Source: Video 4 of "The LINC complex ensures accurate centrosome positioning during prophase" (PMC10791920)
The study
The authors film human cells entering mitosis and track the two centrosomes, the nucleus and the cell outline in 3D. They ask what guides centrosome placement before the nuclear envelope becomes permeable, testing cell shape and rounding, the nuclear lamina, and the LINC complex (SUN proteins and nesprins), which links the nucleus to the cytoskeleton.

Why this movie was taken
It shows an RPE-1 cell (untransformed, near-diploid human line) with no depletion, as the comparison for cells depleted of SUN proteins. The cell sits on a fibronectin-coated coverslip without a micropattern. Histone H2B-GFP (magenta) marks chromatin; RFP-tubulin (grey) marks microtubules and is used to follow the centrosomes. The large panel is a top projection; the strips at the right and bottom are lateral projections. Spinning-disc confocal, 17 planes 0.5 µm apart, one stack every 20 s. The clock is min:sec, from -09:00 to 03:00; zero is nuclear envelope permeabilization. Scale bar 10 µm (printed in the frames; the caption's "mm" appears to be an error).

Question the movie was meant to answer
Where are the two centrosomes relative to each other and to the nucleus as an unperturbed cell enters mitosis, and how does this change over time?

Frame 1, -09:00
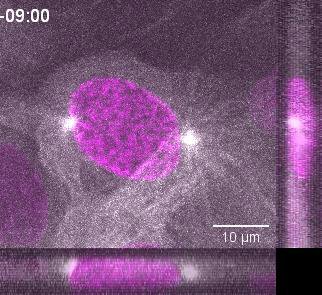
This RPE-1 cell is in prophase, with its duplicated centrosomes already far apart before the nuclear envelope is permeabilized. In other work, kinesin-5 (Eg5) slides antiparallel microtubules to push centrosomes apart, while dynein loaded at nuclear pores keeps them close to the nucleus (PMC2850381). SUN proteins in the inner membrane bind nesprins in the outer one, coupling lamina and chromatin to the cytoskeleton. This unperturbed cell shows the placement that SUN depletion might disturb, and early placement matters because it sets the geometry in which spindle microtubules first meet chromosomes.

RFP-tubulin marks two compact, bright centrosomes on opposite flanks of the nucleus, about 21 µm apart. Such brightness suggests that they have begun maturing and nucleating more microtubules. One abuts the nuclear edge; the other sits slightly off it. The line between them runs oblique to the nucleus's long axis, so they occupy neither its tips nor exactly its short axis. In the lateral views the outer one lies level with the middle of the flattened nucleus, while the abutting one sits about 1 µm nearer one flat face, at the nuclear shoulder.

H2B is mottled and rim-enriched, consistent with early condensation, and its sharp boundary fits an intact envelope. The line across one end of the nucleus is the edge of a microtubule array that runs from near the outer centrosome over or under that end; H2B is unbroken beneath it, so no fold is needed to explain it. Microtubules still run through the spread cytoplasm, so the interphase array is not fully dismantled.

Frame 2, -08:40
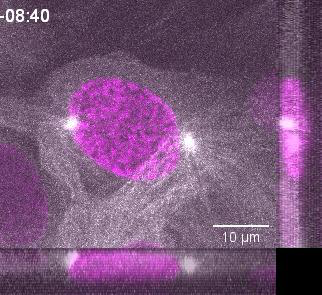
The cell holds its centrosomes at opposite flanks of the nucleus, and their separation stays close to 21 µm. This suggests that the forces acting on them are nearly balanced, with no strong net outward push over these 20 s. The centrosome that sits slightly off the nucleus shifts by roughly 0.7 µm, mostly parallel to the nearby nuclear edge, while its partner barely moves. Uneven pulling by dynein at the envelope or cortex could cause such a slide, but the tubulin spot also changed shape, so one step does not establish directed movement.

H2B keeps its mottled texture and sharp outline, with no visible advance in condensation or loss of the nuclear boundary. Microtubule bundles are somewhat clearer in the cytoplasm beside the nucleus, confirming that a long-range array persists, though a focus shift, which displaced nucleus, centrosomes and surrounding cytoplasm together in the lateral views, may explain the added clarity.

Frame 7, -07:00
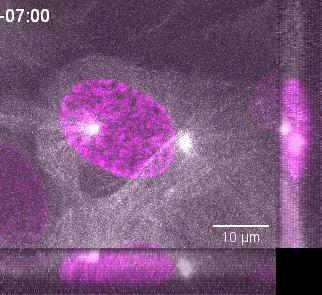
The cell now carries one centrosome across a broad face of the nucleus, so the apparent balance of forces at the start has not lasted. The centrosome that abutted the nuclear edge travels steadily inward at about 2.5 µm/min, ending about 5 µm inside the nuclear margin, while its partner stays beside the opposite flank, still about 2 µm off the edge. Their projected separation falls from about 21 to 17 µm. In the lateral views the moving centrosome hugs the flat face toward which it was already offset.

The nuclear edge it crossed shifts about 1.5 µm the opposite way, while neighbouring cells stay still, as expected if envelope-bound dynein reels in centrosomal microtubules and reaction force moves the nucleus. The outer centrosome also shifts, by a little under 1 µm in the same direction as the nucleus, which suggests the two are mechanically linked. In other work this dynein is loaded at nuclear pores through BICD2 (PMC2850381). Cortical forces or pushing by microtubules could contribute. In other work, centrosomes approach the shortest nuclear axis before permeabilization (PMC8014196); this migration fits that, though only one centrosome has moved over the nucleus.

H2B texture is somewhat coarser, suggesting advancing condensation, and the nuclear outline remains sharp.

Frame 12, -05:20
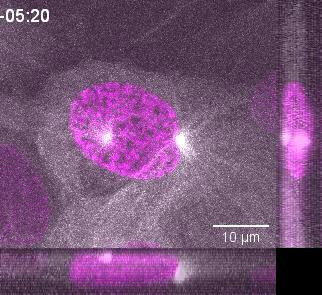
The cell now draws its nucleus and outer centrosome together while the other centrosome keeps migrating across the nuclear face. The nucleus shifts steadily by about 1.4 µm toward the outer centrosome, which barely moves until the last 20 s, then steps inward and ends against the nuclear edge. Dynein on the envelope would explain this docking. In other work it sits at nuclear pores, and SUN1 or SUN2 depletion lowers its level there (PMC13434721). Cortical forces or pushing microtubules could also move the nucleus.

The centrosome on the face travels roughly 3 µm, but part of that is carriage by the nucleus; relative to the nucleus it moves nearer 1.5–2 µm. Because both now move the same way, the reaction-force idea at -07:00 cannot alone explain nuclear motion. Separation falls from about 17 to 13 µm, yet the lateral views still show one centrosome on a flat face and the other at the side, so the pair does not yet span the thin nuclear axis.

The cell margin nearest the nucleus has begun to retract, drawing in by about 1 µm, as expected when a cell loosens its spread shape before rounding.

H2B keeps clear chromatin-poor gaps within a still-sharp boundary, as condensation continues.

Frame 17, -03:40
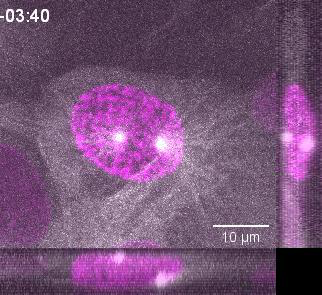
The cell now brings its centrosomes toward opposite flat faces of the nucleus, so the axis between them tilts toward the nucleus's short dimension. The formerly docked centrosome slides steadily under the margin at about 2 µm/min and ends roughly 4 µm inside it. Its partner advances about 2 µm the opposite way, part of this being carriage by the nucleus. Projected separation falls from about 13 to 7.5 µm, but the lateral views put them on opposite faces, with the nucleus between them. The shrinking distance therefore reflects migration over the nuclear surface, not collapse of the pair.

Both centrosomes hug the nucleus as they travel, which fits dynein loaded at nuclear pores, a step that needs SUN proteins in other work (PMC13434721); pushing by microtubules against the cortex could also contribute, and this unperturbed cell cannot separate the two. An aster fans from the newly arrived centrosome past the nuclear edge, so its haze over the chromatin is overlap in projection, not tubulin entry: nuclear areas away from the asters stay as dark as before. The microtubule bundle across the nuclear end still leads back to this centrosome as it slides in.

The cell margin keeps drawing in toward the nucleus. The H2B boundary stays sharp and chromatin looks slightly more thread-like, as in late prophase.

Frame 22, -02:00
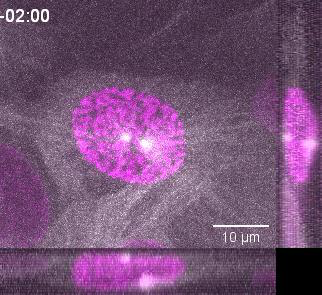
The cell continues turning its centrosome axis toward the nucleus's short dimension. The later-arriving centrosome advances at about 1.6 µm/min across its flat face, slowing at the end, while its partner moves about 1.2 µm toward it across the opposite face. The nucleus drifts only about 0.5 µm, so most of this is migration over the envelope. Projected separation falls from about 7.5 to 4 µm, but the lateral views keep the pair roughly 4 µm apart in depth on opposite faces, steepening the axis from about 27° to 48°. Traction by envelope-bound dynein remains the likely driver, with cortical contributions unresolved.

The faster centrosome trails a broad microtubule fan toward the margin it came from; those microtubules could push it inward. The bundle across the nuclear end loses its link to this centrosome by about -03:20 and breaks up, while H2B beneath it is unchanged. Both centrosomes also start to lose RFP-tubulin signal, by roughly 15–20%, although the cytoplasm keeps its brightness, so their asters are shrinking rather than bleaching.

H2B develops a scalloped rim, indicating further condensation, but stays confined. Tubulin over the nucleus away from the asters has risen only slightly, so the barrier still largely excludes it.

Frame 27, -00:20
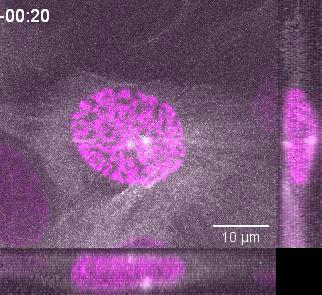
The cell has nearly aligned its centrosomes across the nucleus's short dimension, and its nuclear barrier already seems to be loosening. RFP-tubulin over nuclear regions far from the asters climbs steadily from about -01:40, until the nucleus hardly stands out as a dark area. At the same time both centrosomes dim to their lowest level, about half to two-thirds of their -03:40 signal. In HeLa cells, tubulin entering the nucleus dilutes the cytoplasmic pool and centrosomal microtubules dip briefly (PMC5778756); the coincidence here fits that, though cytoplasm or microtubules lying over the nucleus could add to the haze.

Projected separation falls from about 4 to 2.8 µm, almost entirely in the first 40 s, then holds. The depth gap stays near 4 µm, so the axis steepens to roughly 55–60° but has not become fully perpendicular to the flat faces. The nucleus barely drifts, so the remaining motion is over its surface: the two slide about 1.5 and 0.6 µm in roughly opposite directions, swinging the projected axis by about 30°. The slowing suggests that inward traction is nearing balance with opposing forces, or weakening as the asters shrink. The pair also sits about 2 µm off the nuclear centre.

H2B resolves into coarser, more thread-like clumps separated by clearer gaps, yet keeps its outline. The chromosomes thus lie between the two asters as tubulin gains access, a geometry thought to favour early capture.

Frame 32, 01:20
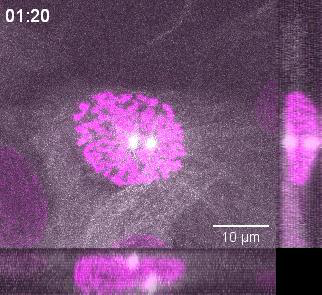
The cell has crossed into prometaphase: the nuclear barrier has opened and the two asters are starting to build a spindle with the chromosomes between them. Tubulin over the chromatin matches the surrounding cytoplasm by about 01:00, so the barrier no longer excludes it. The centrosomes recover from their dip: RFP-tubulin brightens and broadens at both from 00:00 to 01:20, while the cytoplasm and its bundles fade a little. This suggests that tubulin is shifting from the interphase array to the poles. In HeLa cells, centrosomal microtubules also rebound within minutes of permeabilization (PMC5778756). Nuclear factors released at permeabilization, such as TPX2, and rising Cdk1 activity probably contribute.

The centrosomes largely keep their placement. Their projected separation stays near 3 µm while the axis swings by roughly 20°, and their depth gap stays near 4 µm, with one still at each face of the chromatin. Opening the envelope therefore does not at once change the geometry, and the poles have not yet begun to move apart.

H2B resolves into thicker rods with a ragged rim, and the chromatin mass narrows slightly, as expected once chromosomes lose lamina support. The cell margin nearest the nucleus draws in by about another 1.5 µm, almost to the chromatin. Some haze may be invading microtubules, but projection cannot distinguish them from overlying asters, and no kinetochore attachment is resolved.

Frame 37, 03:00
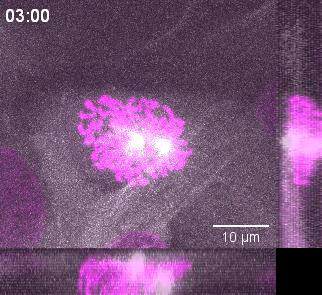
The cell is building a spindle: its poles have begun to separate, and the pole axis is tipping toward the plane of the coverslip. Projected separation grows from about 3.1 to 5 µm, mostly after 01:40, while the depth gap stays near 4 µm. The poles therefore spread sideways rather than drawing level: true separation rises from about 5.3 to 6.4 µm, and the axis falls from near 55° to about 40°. Large aster halos and the bottom of the imaged stack, which cuts into the chromatin, limit the depth estimate. One pole largely drifts with the chromosomes; the other travels about 2.5 µm outward. Kinesin-5 sliding of overlapping microtubules is a likely driver, with cortical pulling possible.

RFP-tubulin asters enlarge strongly, and the lateral views now show a continuous band through the chromatin instead of two separate spots. This strengthens the case for microtubules between the poles, although glare contributes. Chromosomes become thicker rods with arms projecting outward, but no metaphase plate has formed.

The cytoplasm keeps dimming as the asters grow, though some bundles beside the chromosomes persist, perhaps in an overlapping interphase neighbour. The near-perpendicular placement at permeabilization was thus a transient starting geometry.

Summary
In prophase, this RPE-1 cell carries its centrosomes over the nuclear surface, so that they face each other across the thin nuclear dimension as the barrier opens. At -09:00 they are about 21 µm apart, on opposite flanks. One migrates over a flat face by -07:00. The other docks at the nuclear edge around -05:20, then slides under the opposite face by -03:40. Projected separation falls to about 2.8 µm by -00:20, but a depth gap near 4 µm keeps the nucleus between them. Meanwhile H2B condenses, and the cell margin nearest the nucleus retracts by about 4 µm.

From other work, dynein loaded at nuclear pores (PMC2850381), with help from SUN proteins (PMC13434721), probably pulls the centrosomes along. Cortical pulling or microtubule pushing could contribute, and this unperturbed cell cannot separate them.

RFP-tubulin starts to appear over the nucleus from about -01:40, while both centrosomes dim to a minimum at -00:20. After 00:00, tubulin accumulates at the poles and the chromosomes lose their smooth outline. By 03:00 the poles are separating, probably through kinesin-5, and their axis is tipping back toward the coverslip.

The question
In this cell, the centrosomes begin far apart beside the nucleus (-09:00). They reach opposite flat faces by -03:40 and lie nearly, but not fully, along the shortest nuclear axis just before the clock's zero. The axis at -00:20 is about 55–60° from the coverslip plane and about 2 µm off the nuclear centre. Placement then changes little until 01:20, and by 03:00 the axis has fallen to about 40°, because the poles spread sideways while their depth gap stays near 4 µm.

The movie answers the descriptive question clearly for one cell, provided the lateral views are used, since the top view alone suggests the pair is collapsing. It cannot show how typical this is, or that SUN proteins are required.

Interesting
The centrosomes migrate one after the other: one crosses its face by -07:00, while its partner stays outside until about -05:20. Centriole age or local dynein loading could set the order. The asynchrony is clear here, its cause unknown. Marking the older centriole (for example with cenexin) in many cells would test this.

The centrosomes lose about a third to a half of their tubulin signal between -03:40 and -00:20, then recover, with the low point falling while tubulin is appearing over the nucleus. In HeLa cells, tubulin entry dilutes the pool and causes such a dip (PMC5778756). Here the dimming starts a little before the clear nuclear rise, so falling nucleation or microtubule release may also act. I am confident of the dip, less of its cause. A nuclear-import reporter filmed with tubulin would time barrier loss independently.

The microtubule bundle across one nuclear end loses its link to the outer centrosome at about -03:20, as that centrosome slides beneath the nucleus. It may have slipped off or depolymerized; H2B shows no fold beneath it. Cutting it earlier with a laser would show whether it holds the centrosome back.

